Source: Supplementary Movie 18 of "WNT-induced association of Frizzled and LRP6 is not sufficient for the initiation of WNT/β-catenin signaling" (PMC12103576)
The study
The authors use BRET, signalling assays and live single-molecule imaging to ask how WNT ligands affect the receptor Frizzled 5 (FZD5) and the co-receptor LRP6.

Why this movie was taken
It belongs to the set made with LRP6-5A, a mutant lacking the phosphorylation sites in its C-terminal tail. A CHO-K1 cell expressing SNAP-FZD5 (SiR-647 label) and Halo-LRP6-5A (R110 label) was treated with 100 nM WNT-3A and imaged by TIRF at 37 °C. The legend says "early" but gives 10-30 min, so this is probably the late time point. The movie shows computed single-particle tracks on white, not raw fluorescence (raw data: Movie 17): FZD5 magenta, LRP6-5A green, co-locomotion of the two blue. One panel; no clock or scale bar. Originals were taken every 33 ms for 400 frames; playback is said to be real time, but this file has 100 frames, about 14 distinct, so the interval here is uncertain.

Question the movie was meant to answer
How do FZD5 and LRP6-5A molecules move in the membrane after WNT-3A, and do any move together?

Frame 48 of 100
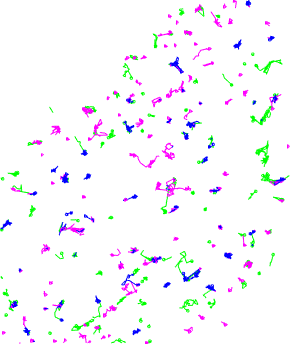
The plasma membrane of this CHO cell carries two halves of a WNT receptor: FZD5, a seven-pass receptor that binds the WNT lipid, and LRP6, a single-pass co-receptor. In the usual model, WNT-3A bridges them, kinases phosphorylate the LRP6 tail, and the tail then recruits Axin, stabilising β-catenin [PMC2654145] and helping receptors cluster into signalosomes. LRP6-5A lacks these phosphorylation sites, so the experiment asks whether WNT-treated receptors can still travel together without that step.

Both receptors are spread as single molecules or small assemblies over the adherent membrane. Some FZD5 and LRP6-5A tracks wander in long paths, while many stay in compact knots, suggesting confinement, although brief tracks also look compact. A path stays drawn while its molecule is followed, so a knot can also be a place the molecule has already left. Co-locomotion fills about a fifth of the track area, mostly as tight knots. Several LRP6-5A paths join shared segments, consistent with pairing or parting; a still frame cannot give the order.

Tail phosphorylation at these sites is apparently not essential for co-movement. In the set's single untreated LRP6-5A cell the shared fraction is near 6%, in line with a WNT-3A effect, but labelling density and cell differ. Shared tracks could also reflect a common compartment or endocytic site. The names follow this movie's legend: the matching fluorescence movie shows the two labels the other way round, so which receptor is which is uncertain.

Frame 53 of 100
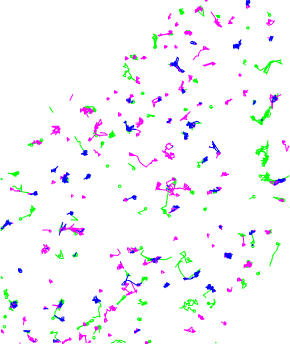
FZD5 and LRP6-5A pairing now looks dynamic, and one encounter supplies the order that the earlier still could not. Near the centre of the adherent membrane, an FZD5 signal was first detected beside an LRP6-5A path two frames before the still, and the two became a shared track one frame later. The shared path then lengthens across open membrane to about 0.8 µm by frame 52. In the matching fluorescence LRP6-5A is bright along this stretch, but FZD5 is barely above background, so LRP6-5A clearly travelled while its partner's company is weakly supported. At the tip, a second FZD5 spot appears just beyond the path and is joined to it by frame 53; this looks more like another FZD5 arriving than a pair parting. The older LRP6-5A stretch vanishes at the same moment because its track was broken, since LRP6-5A fluorescence is still there.

Such movement would argue against two molecules merely sitting in one fixed trap, but this case alone does not establish it. Most tight co-locomotion knots barely change, consistent with a confined population. Elsewhere, a new co-locomotion track appears near the upper cell edge, while a free LRP6-5A molecule toward the opposite side extends a nearly straight path.

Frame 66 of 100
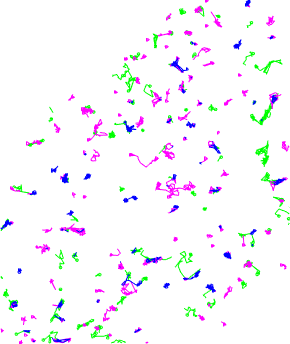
FZD5 and LRP6-5A keep exchanging partners, and the central pair shows both a clear joint spell and a parting. Its shared track resumes by frame 55, near where it began, with fluorescence from both receptors through frame 57. From frame 58 the two are followed separately: FZD5 makes a small loop on one side while LRP6-5A stays on the other, about half a micrometre away, and both remain detectable at first, so bleaching does not explain the split. Just below, an LRP6-5A path becomes shared for three frames and then continues as FZD5 alone.

Another possible separation lies toward the upper-left cell edge. A short shared segment leads to an LRP6-5A molecule that traces a free loop beside a still-compact FZD5. A neighbouring LRP6-5A track ends just as this loop begins, so the loop may belong to that neighbour. Nearby, another LRP6-5A steadily explores a branching patch without pairing.

Mid-cell, an LRP6-5A molecule appears beside overlapping FZD5 paths, moves onto their upper end and stays there as a new shared knot from about frame 59. Near the lower border a co-locomotion path lengthens. Several shared tracks disappear abruptly, probably through bleaching or loss of tracking, although internalisation is possible. Other tight knots hold their positions, consistent with a confined population that persists without the mutated phosphosites.

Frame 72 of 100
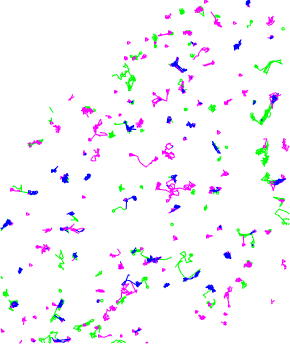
FZD5 and LRP6-5A give the clearest parting so far. In mid-cell, two shared spots sit side by side. At frame 67 LRP6-5A shoots about 0.4 µm from one of them toward the lower edge, then continues alone on a lengthening path, while FZD5 remains at the branch point and the neighbouring spot keeps both receptors. The first step is drawn as shared, but it lasts one frame and the matching fluorescence shows no FZD5 at its tip, so LRP6-5A most likely left alone. The fluorescence agrees: LRP6-5A signal at the old spot falls by more than half while FZD5 signal there hardly changes. Bleaching therefore cannot explain the split. Probably the contact was reversible, although LRP6-5A may have swapped in from the neighbouring spot.

The separation candidate near the upper-left edge stays unresolved: its free LRP6-5A loop vanishes, while its FZD5 partner remains and its track now joins a neighbouring FZD5 segment.

The central group of overlapping FZD5 paths adds only a short stretch. Many compact shared knots hold position, so lasting confinement and brief pairing continue side by side without the LRP6 phosphosites.

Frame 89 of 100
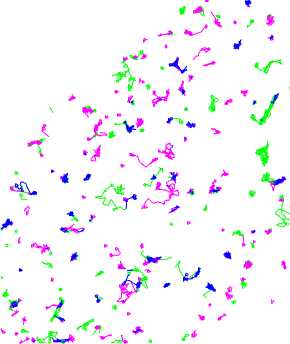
The LRP6-5A molecule that left its shared spot in mid-cell stays free, so that parting now looks more lasting than a missed detection. Its solo path lengthens into an arc about 1.4 µm wide and nears a compact LRP6-5A patch, while FZD5 signal remains by the old branch point. A swap with a neighbouring molecule is still possible.

Other apparent encounters are weaker. Nearby, a shared spot present from frame 82 is joined at frame 86 to a neighbouring LRP6-5A track by one long step, which then runs on alone; the linkage is doubtful. Higher up, an LRP6-5A molecule is first detected alone beside a compact shared knot at frame 86 and is linked to it two frames later, so it may have left unseen or just come close. Near the left edge a looping path is drawn as shared, but in the matching fluorescence both receptors stay at the original knot and the loop carries only weak FZD5 signal, so joint travel is not established there.

A central FZD5 molecule crosses fresh membrane alone, probably by free diffusion, while many tight shared knots hold position. Without the phosphosites, contacts therefore range from brief to lasting; this cell alone cannot show whether phosphorylation would lengthen them.

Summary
WNT-3A is thought to bridge FZD5 and LRP6 at the cell surface. Phosphorylation of the LRP6 tail then recruits Axin, which helps build signalosomes. LRP6-5A lacks those phosphorylation sites, yet at frame 48 it already shares tracks with FZD5 across the adherent membrane, alongside many unpaired molecules of each receptor.

Near the cell centre FZD5 joined an LRP6-5A path just before frame 48, and a shared path lengthened to frame 52, though its FZD5 fluorescence was faint. The two were clearly together at frames 55-57 and apart from frame 58. In mid-cell, LRP6-5A left a shared spot alone at frame 67 while FZD5 stayed; its solo path had become an arc about 1.4 µm wide by frame 89. A looping path near the left edge is drawn as shared, but the fluorescence does not support joint travel.

About two thirds of the shared marks at frame 48 are still drawn at frame 89, but only about half of those checked still carry both receptors' fluorescence; the rest are largely old track. No build-up of large assemblies is obvious. All 100 frames differ, but elapsed time is uncertain: about 3.3 s if they are consecutive, about 13 s if the 400 originals were thinned.

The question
The movie answers this partly. FZD5 and LRP6-5A both have mixed mobility, and some share positions after WNT-3A (all frames). In the matching fluorescence the two signals coincide clearly more than when one image is shifted by half a micrometre, so chance overlap alone does not explain it. Frames 55-58 best show a pair and its parting, frames 67-89 the clearest separation. Long joint travel is less certain. So the mutated phosphosites are apparently not required for association.

Compared with one cell each from the same set, co-locomotion fills about 22% of track area here at frame 48, 10% in early WNT-3A, 6% untreated, 5% for an unrelated receptor with LRP6, and 27% for wild-type LRP6 late after WNT-3A. This fits a WNT-3A effect, but density differs and many cells are needed. Shared tracks do not prove direct binding, and the early or late label remains unresolved. The fluorescence movie also shows the two labels the other way round from these tracks, so which receptor moved in each event needs checking with the authors.

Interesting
1. LRP6-5A may be freer after leaving FZD5. The mid-cell complex was compact, but its LRP6-5A travelled widely once alone (frames 67-89). FZD5 or its local compartment might restrain it. Confidence is low: this is one case, and the receptor names may be exchanged. Diffusion measured before and after many separations would test it.

2. Some LRP6-5A molecules stay within bounded membrane areas. Near the right side, one patch fills in by about a third from frame 48 to 89, yet its outer limits stay near 1.5 by 0.6 µm, and a neighbouring V-shaped path persists. Actin barriers or membrane folds could confine them. The boundary is clear; its cause is a guess. Imaging actin and membrane, then mildly disrupting actin, would test this.

3. Long-lived shared knots may mark trapping or endocytic sites. About half of those checked keep both signals in place from frame 48 to 89. In other work LRP6 signalling needs the AP2 clathrin adaptor, with clustering proposed in clathrin-coated areas [PMC12095580]. I am fairly sure of their persistence but not their identity; receptors stuck to the glass are possible. Clathrin or caveolin co-imaging, endocytosis inhibition and a surface-adhesion control would separate these.

